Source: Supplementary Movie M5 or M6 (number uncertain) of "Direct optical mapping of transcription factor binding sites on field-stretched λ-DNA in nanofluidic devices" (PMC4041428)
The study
The authors attach a fluosphere to one end of purified bacteriophage λ-DNA, cross-link E. coli RNA polymerase (RNAP) to the DNA in a tube, and stretch single molecules with an electric field in 60 nm deep, 10 µm wide fused-silica nanoslits to map where the protein sits. No cells are filmed.

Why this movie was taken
It belongs to the tests in which the field is switched on and off. Green is DNA stained with YOYO-1; red is both the end-labelling fluospheres, which are trapped at the junction between microchannel and nanoslit, and the quantum dots that label RNAP through antibodies. Single-panel green/red overlay, epifluorescence, 100× oil lens. On-screen text gives the field state ("Electric field ON" at the start, "E-field ON again" at the end). The stretching field described is about 500 mV/cm. Frame interval and scale are not stated.

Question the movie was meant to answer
How do the DNA molecules and the red spots behave when the electric field is switched, and can this tell bound protein from stray label?

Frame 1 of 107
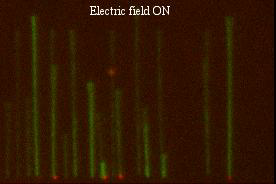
Single λ-phage DNA molecules, normally 48.5 kb, are held stretched here by a balance of forces. The field pulls on the negatively charged phosphate backbone along its whole length, while the fluosphere on one end, too large to enter the 60 nm slit, anchors the molecule at the microchannel junction. Opposing this pull is entropic elasticity, which should coil the chain back once the field stops. Cross-linked RNAP carries a quantum dot through antibodies, so its distance from the anchored end can report its binding site.

With the field on, more than a dozen YOYO-1-stained molecules lie straight and parallel from the junction. Fluospheres show clearly at only a few bases, so some anchors are dim or absent. Several molecules extend to similar distances, but others are much shorter: probably broken fragments, or, where short and bright, DNA that is folded or incompletely extended. A stretch that brightens toward its base may be two overlapping molecules.

One label sits well inside the slit, on a faint molecule roughly 70% of the way to its free end. It could be RNAP-bound or a stray dot stuck to silica. Position alone cannot decide; switching the field can, since a bound label should recoil and re-extend with its DNA, whereas a surface-stuck one should stay put.

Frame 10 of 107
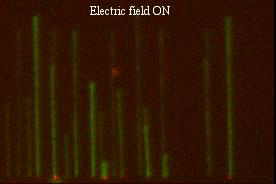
The DNA stays at its steady extension while the field is on: electrophoretic pull still balances elastic recoil, and the free ends keep essentially the same distances from the junction. The molecules still sway sideways, with several free ends shifting more than their bases. This fits thermal motion of a tethered polymer, since tension in a field-stretched chain builds up toward the anchor and is lowest at the free end.

The label inside the slit wanders sideways too, one way and then back past its starting line, yet stays at nearly the same distance from the junction. For most of this interval the faint strand sways with it from frame to frame, so the label is probably tethered to that molecule. A stuck dot should not move and a free one should drift along the field. By the end the label sits slightly beside the strand. Separate capture of the two colours is a poor explanation while both move together; the recording's coarse colour sampling is more likely. The field switch is therefore no longer the only evidence, but its test of recoil is still to come. Even a tethered label could be nonspecifically bound to DNA.

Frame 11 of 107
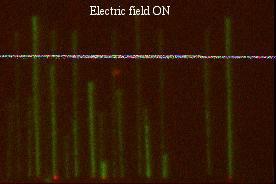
The DNA stays at its field-on steady state: every molecule that can be followed keeps its extension, with only slight sideways sway at the free ends, so neither recoil nor further stretching has begun. The bright line cutting across all the molecules at once is a recording fault. It isn't a break in the DNA or a response to the field, since the strands continue unshifted on both sides of it.

The label inside the slit holds its distance from the junction, and both it and the faint strand beside it sit very slightly to the same side of where they were. That fits a tether, but the shift is too close to frame-to-frame jitter to add much. The label also looks dimmer, which could be quantum-dot intensity fluctuation or motion blur; one frame gives no reason to think that it has detached. Bound protein and stray label still have to be separated by switching the field off.

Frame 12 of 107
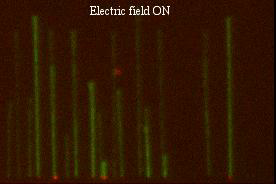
The DNA stays at its field-on extension, with free ends as far from the junction as before, so electrophoretic pull and elastic recoil remain balanced. The free ends make small sideways shifts over nearly fixed bases, and not all in the same direction. This favours independent thermal bending of each chain over stage drift or a change in the field. The recording fault has gone and left the strands intact.

The label inside the slit is brighter and sharper again, so its dimming was not loss of the dot; blinking or blur remains likely. It keeps its distance from the junction and moves slightly farther sideways, while the faint strand barely moves. Taken with the previous frame, both have shifted to the same side by similar small amounts, so shared motion still fits a tether, though one such step proves little. An antibody linker, tens of nanometres long, is probably too short to explain the visible gap; coarse colour sampling in the recording could, as could attachment to a different, dimmer molecule lying alongside.

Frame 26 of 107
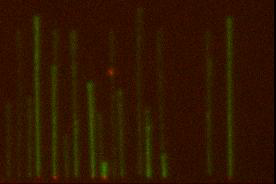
The DNA remains under electrophoretic tension: free ends stay as far from the junction as before, with no entropic recoil. The "ON" caption has disappeared, but the extended DNA indicates that the field is still on, or at most has only just been switched. The longest faint molecule has not stretched further; the caption had been covering its tip.

The label inside the slit spends most of this interval just to one side of the faint strand, then crosses back onto its line, all at the same distance from the junction. It never leaves this molecule's neighbourhood, and the small gap stays nearly constant while both sway, so a tether to this DNA is the best reading. A steady gap is not what separate colour timing would give; colour sampling in the recording, or an unseen neighbouring molecule, could cause it. Specific RNAP binding remains unproven.

Near one fluosphere, the faint distal stretch has swung from one side of the brighter, shorter strand to the other. This strengthens the idea that two molecules overlap there, each fluctuating independently.

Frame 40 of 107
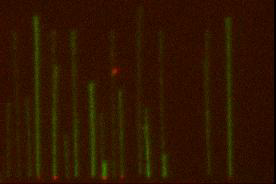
The DNA stays under electrophoretic tension, its free ends still at the same distances from the junction, so the chains have not recoiled and the field is evidently still on.

The label inside the slit nearly went dark early in this interval, then recovered at the same distance from the junction, while at least one fluosphere stayed bright. That fits quantum-dot blinking, in which trapped charge briefly suppresses emission, and suggests one dot or very few rather than a stray many-dye fluosphere. It identifies the probe, though, not specific RNAP binding. The label again sits slightly beside the faint strand.

Two compact YOYO-1-bright bodies also reached the junction, probably DNA coils in the microchannel. One moved along it and left view without stretching into the slit; entering a 60 nm slit costs a coil entropy. The other was gone in the next frame, and a faint streak showed in the slit above it while it was last seen, so it may have threaded in and run through unanchored. A red spot now marks the base of a mid-length molecule, possibly its previously dim fluosphere, though a dot cannot be excluded.

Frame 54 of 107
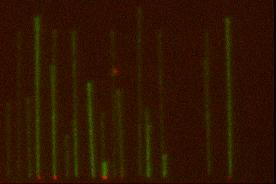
The DNA is still held at its field-on extension: free ends keep their distances from the junction, and neighbouring tips sway over nearly fixed bases. One mid-length molecule looks wider and fainter toward its tip without shortening, probably sideways motion blurred within an exposure.

Unanchored DNA is also running through the slit. A compact YOYO-1-bright body reached the junction beside a short molecule, which looked thicker and brighter as signal spread into the slit. In the next frame the body was gone and a broad, faint streak lay deep in the slit on the same line, with no link to the junction. A second body then drifted along the junction and vanished, and a faint streak crossed the slit near its last position for one frame. Each coil probably threaded an end into the slit and, with no fluosphere to stop it, was pulled through, leaving no stretched strand.

The label inside the slit again wanders sideways at a constant distance from the junction and is dimmer now, as a blinking dot could be. The red spot at the mid-length molecule's base came and went repeatedly. This weakens my suggestion of a fluosphere, whose many dyes should not blink, and favours a quantum dot, although a fluosphere moving in and out of focus remains possible.

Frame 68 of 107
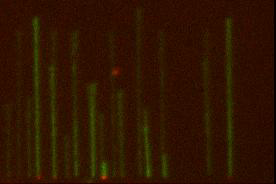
The DNA stays under electrophoretic tension: free ends keep their distances from the junction, so the field evidently remains on. The mid-length molecule whose tip had looked wide is narrow again, while a brighter neighbour's tip has now broadened at nearly unchanged length. This supports sideways thermal motion blurred within an exposure, strongest at the low-tension free end, over a change in the DNA.

The label inside the slit has brightened and still wanders at a constant distance from the junction. Over the whole field-on record its sideways position follows the faint strand's within the same frame (correlation about 0.6), but not that of the other strands measured (at most 0.2). This is good evidence that the label rides on this molecule; its recoil remains untested.

YOYO-1-bright bodies again appeared along the junction. Two vanished as a faint streak crossed the slit near where they had been, for one frame only, consistent with unanchored DNA threading in and running through; others slid past without entering.

The red spot at the mid-length molecule's base reappeared and vanished, but an apparent fluosphere at another base also faded and recovered, and is dim again. Flicker at the junction therefore doesn't favour a quantum dot as I suggested; beads shifting focus in the deeper microchannel could explain both.

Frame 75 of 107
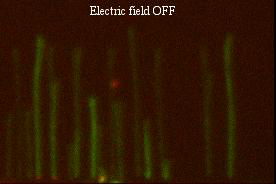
The DNA is recoiling: with the field switched off, nothing pulls on the phosphate backbone and entropic elasticity draws each chain back toward its anchor. Retraction is barely visible at first, then quickens, with the longest molecules now about a tenth shorter. A freely relaxing chain should retract fastest at the outset, so the slow start may mean that the field decayed gradually. Losing tension also lets the chains bend more, and one bright, formerly straight molecule is now bowed.

The label inside the slit moves back with the DNA. It and the faint strand's tip both lose about 11% of their distance from the junction, leaving the label roughly 73% of the way along. This argues strongly against sticking to silica and supports attachment to DNA, probably this molecule. Specific RNAP binding remains unproven, and re-extension is still to be seen.

A YOYO-1-bright body slides slowly along the junction, staying outside the slit, consistent with unanchored microchannel DNA.

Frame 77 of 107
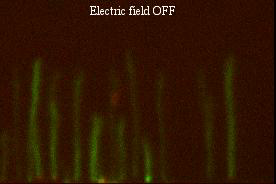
The chains keep recoiling, faster than before. Long and shorter strands have given up broadly similar distances, so the long ones lose about a sixth of their length while a short bright one loses over a third. A field that is still falling can explain this: tension at any point depends on how much DNA lies beyond it, so slack forms mostly near the free end, which is alike in long and short molecules. In a companion recording of this system, captioned as a slow reduction of the field, recoil also starts gently and quickens. Lower tension also lets bends appear along several strands.

The label again retracts with the DNA, losing about 15% of its distance from the junction, against 17% for the faint strand's tip. It lags at first, then catches up, staying at about 73% of the way along. Motion blur or blinking could explain its dimming.

A broad strand base briefly splits, revealing a second, short molecule, which then vanishes, as does a short stub elsewhere. Both probably withdrew into the microchannel. The bright spot now at the base of the short bright strand could be coiled DNA, its own or the stub's.

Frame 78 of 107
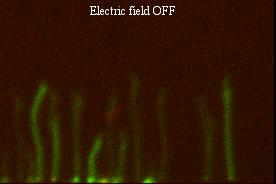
The chains keep recoiling and lose about as much length in this single frame as in the previous two: the long strands shorten by roughly 15–25%, a short bright one by about a third. Recoil could be quickening as the field falls further, or the recording may have skipped time. Slack now shows as broad bends in the brightest long strand and the short one beside the labelled molecule, since thermal motion is no longer straightened by tension.

The shortest bright strand has collapsed into a compact YOYO-1 spot at the junction, supporting the idea that the spot includes its own DNA. Similar spots now mark several other bases. Relaxed DNA is probably gathering there or leaving for the roomier microchannel, though unanchored DNA could contribute.

The label retracts again, losing about 20% against 24% for the faint strand's tip, while remaining on that strand. It now sits about three-quarters of the way along. A small outward shift is expected if the free end, where tension is lowest, slackens first, and a label in a companion recording shows one as the field is lowered; here blur makes it uncertain. Co-recoil supports attachment, not specific RNAP binding.

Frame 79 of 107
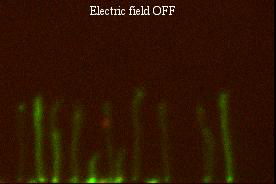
The chains keep recoiling, and slack now gathers at their free ends. Several tips are brighter or rounder than the stretch below them, most clearly on the brightest long strand and the faint one at the far edge. Tension was always lowest there, so the free end probably coils first, packing more YOYO-1-stained DNA into less length. Long strands lose about 10–15% and the two short ones around 40%, again broadly similar distances. Recoil isn't accelerating; the loss is no larger than in the last frame. The brightest strand has straightened while shortening, so its bow was a passing fluctuation rather than lasting slack.

The label, compact again, retracts by about 13% and shifts sideways with the faint tip. It sits a little over 70% of the way along, so most of its outward shift in the last frame was probably blur. Moving together in both directions strengthens attachment to this molecule, but not RNAP specificity. Bright DNA spots persist at several bases, consistent with DNA collecting at the junction.

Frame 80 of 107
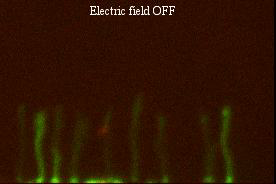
The chains keep recoiling, and the two short strands flanking the labelled molecule have now withdrawn from the slit. A bright YOYO-1 band spans their bases along the junction, probably their relaxed DNA coiling in the roomier microchannel, perhaps with unanchored DNA mixed in. Most long strands lose roughly 10–18%, and both brightest ones bend again as thermal motion outweighs the falling tension.

In the strand with a bright lower part and faint extension, the bright part loses over a third while the faint tip barely retracts. Two overlapping molecules recoiling independently explain this better than one chain.

The tip spot on the faint edge strand has spread out, so that example of end-coiling was probably a brief fluctuation, though several other tips remain brighter.

The label retracts about 14%, against about 10% for its strand's tip, staying near 70–75% of the way along. It sits beside a bend with the tip leaning the other way; colour timing may explain the gap. Attachment to DNA stays well supported, RNAP specificity unproven.

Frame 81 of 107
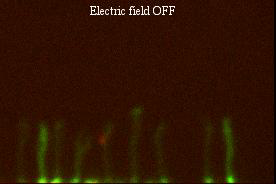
The chains keep recoiling, most long strands losing roughly 11–19% of their length as entropic elasticity goes on unopposed. The strand with the bright lower part now settles an earlier question: the bright part has withdrawn to a spot at the junction, leaving a faint, thin strand that still reaches well into the slit. Two overlapping molecules had shared that position, the shorter one emptying from the slit first.

The tallest strand now carries a brighter, rounded tip, while the tip spot on another strand has spread out, so coiling at free ends probably forms and dissolves as slack is redistributed. Most of the YOYO-1 band along the junction has gone, leaving a short bright stretch, as expected if relaxed DNA moves on into the microchannel.

The label retracts about 18%, matching about 19% for its strand's tip, and stays near 72% of the way along. It still sits just beside the strand, so attachment is well supported, but specific RNAP binding is not.

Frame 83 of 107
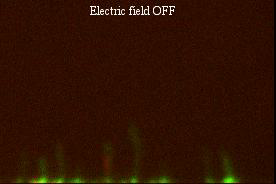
The chains are now probably being pulled bodily out of the slit, as well as recoiling elastically. Most strands lose roughly 35–60% of their length over two frames, and two shrink to faint stubs; the tallest loses only about a fifth to a quarter. Where strands dim or shorten, the YOYO-1 spots at their bases persist, and the one under the brightest long strand grows, consistent with DNA gathering at or beyond the junction.

The label still retracts with its strand, but no longer in proportion: it falls from about 70% to about 40% of the strand's length. It and the faint tip lose similar absolute distances, as expected if the strand slides out while its base coils in the microchannel. Work on nanochannels shows an entropic force at the mouth that opposes DNA entry (PMC5634460); with the field gone, it should draw slack DNA outward. The label's streak along the strand fits motion blur. Attachment remains well supported, but its distance maps position only under steady tension.

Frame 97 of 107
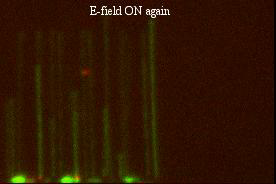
The DNA finishes recoiling, then is driven back into the slit. With the field off, every chain collapses onto the junction, the label disappearing with its strand, and YOYO-1-bright DNA gathers there. When "ON again" first shows, most DNA is still outside; coils must overcome an entropic barrier before the field can pull them in (PMC5634460). The strands then re-extend within a few frames, faster than they recoiled, and most that can be matched return to within about 3% of an earlier length, as intact anchored molecules should. A mid-length strand fills in late.

The label re-extends too, returning to about 72% of the way to its strand's tip. That recovery is strong evidence against stray label, though nonspecific DNA binding remains possible. A second faint strand now lies alongside it.

The strands reappear displaced along the junction, by about a tenth to half of a full strand length, so stage drift alone is unlikely. The gathered DNA was already sliding the same way before the field returned; unloaded beads probably slid with microchannel flow, then were pinned again. Compact DNA bodies persist, and one slides past a stationary strand, so not all the junction signal is anchored slack. At the latest frame a broad, faint strand stands near that body, which has dimmed; it may be DNA threading in.

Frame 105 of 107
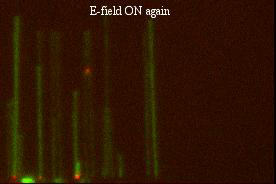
Electrophoresis has now restored steady tension in most strands, and late arrivals thread into the slit. A compact YOYO-1-bright body at the junction gives way to a bright strand, which reaches full extension within about three frames. The delay followed by a fast run fits an entropic barrier to entry: once some DNA is inside, the field pulls the rest through. A red spot remains at its base, probably a fluosphere, so not every such body is unanchored. Another body still slides along the junction without entering. A third dims away together with the faint long strand above it, which lasted only one frame, so this DNA probably had no anchor and ran through the slit.

A short, very bright segment appears at the base of the mid-length strand, beside a bright red spot. It reaches as far into the slit as the short bright strand seen there before switching, which also had a bright red spot at its base. The collapsed short molecule has therefore probably returned. The mid-length strand keeps a brightness step above it, consistent with overlapping molecules of different lengths.

The label holds about 72% of its strand's length, its position before switching. This reversible return supports stable attachment and rules out a dot stuck to silica, but cannot distinguish specific from nonspecific RNAP binding.

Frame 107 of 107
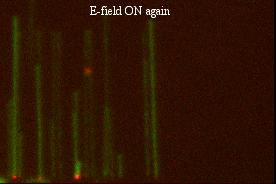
Most of the DNA holds its restored field-on extension, so electrophoretic pull again balances elastic recoil. The bright YOYO-1 body at the junction creeps along it for one frame, then vanishes from its place. At the same moment a faint streak appears far inside the slit, almost in line with it and reaching beyond neighbouring tips, with no clear connection to the junction. This is probably DNA that threaded in without an anchor and is running down the field, as several bodies appeared to do before and after the switch. The body may instead have jumped sideways, since signal also appears farther along the junction.

The closely spaced pair of strands separates toward the tips, showing two molecules swaying independently.

The label stays about 72% of the way along its strand, unlike the apparent runaway DNA. The second faint strand that has lain alongside since re-extension comes and goes as a separate line, so which of the two carries the label is less certain than before switching. The switching test thus supports stable attachment to anchored DNA over stray label, while RNAP specificity would need position matches across many molecules.

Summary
An electric field pulls on the charged backbone of each λ-DNA molecule, a fluosphere too large for the slit anchors one end, and entropic elasticity opposes the stretch. The frame interval is unknown, so times are frame numbers.

Through about frame 68, the balance held: free ends kept their extension and swayed sideways thermally. Compact microchannel DNA drifted along the junction, and at least four times (frames 46, 49, 58, 64) a faint streak crossed the slit as a body vanished, probably unanchored DNA running through. By frame 75, with the field off, the chains were recoiling, slowly at first, probably because the field fell gradually. Long and short strands initially lost similar distances, so short ones emptied first (frames 78–81). Around frames 82–83, DNA was probably also being drawn bodily into the roomier microchannel. The chains then collapsed onto the junction.

By frame 97, with the field on again, most strands had re-extended within a few frames, faster than they had recoiled, and most matched strands returned to within about 3% of an earlier length. A late molecule threaded in by frame 101, and most strands were steady at frame 107. Their bases had shifted unequally along the junction, so matching individual strands across the collapse relies on length, order and label.

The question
Largely answered for stray label. With the field on, the label inside the slit swayed sideways in step with one faint strand (correlation about 0.6, at most 0.2 for the other strands measured) without drifting along the field. It retracted with that strand (75–83), vanished with it, then returned to about 72% of a strand's length (94–107), where it began. A dot stuck to silica would have stayed put, and a free dot should not recover that position, so the label is very probably attached to anchored DNA. In companion passivation recordings, free dots or DNA were driven in with no lasting attachment evident in the slit. Red spots at strand bases flickered too much to identify individually.

The movie doesn't show that this label marks RNAP or a specific site. It follows one label, with no RNAP-free sample, and nonspecifically bound probe would behave alike.

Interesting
1. The label's position is about 35 kb from the anchor if the strand is intact and evenly stretched. About seven molecules, this one included, end at the same extension, which suggests intact λ. That position is near λ's pL promoter if the bead is on the left end. This is a weak guess, since tension stretches DNA more near the anchor and three strands reach farther. Test: identify the beaded end, calibrate extension, map many molecules and mutate pL.

2. Strands differ several-fold in YOYO-1 brightness. Brightness steps returned at the same heights after full collapse, and one bright lower segment emptied before its faint extension (frames 80–81), so stepped strands are probably two molecules of fixed lengths, perhaps on one bead, rather than folds. The two brightest long strands also extend about 10% farther; uneven staining is known, and YOYO-1 lengthens DNA (PMC3799460), but one faint strand reaches farther still. Test: equilibrate the dye, lower the DNA-to-bead ratio and stain with two colours.

3. The label stayed near 70–75% of its strand's length through about frame 80, then fell to about 40% by frame 83. In a companion recording of a slow field reduction, the label's fraction instead rose during early recoil, as expected if the free end slackens first. Elastic recoil may give way to entropic ejection at the slit entrance. Confidence is moderate, from one molecule. Test: faster imaging of several labelled sites in slits of different depths.

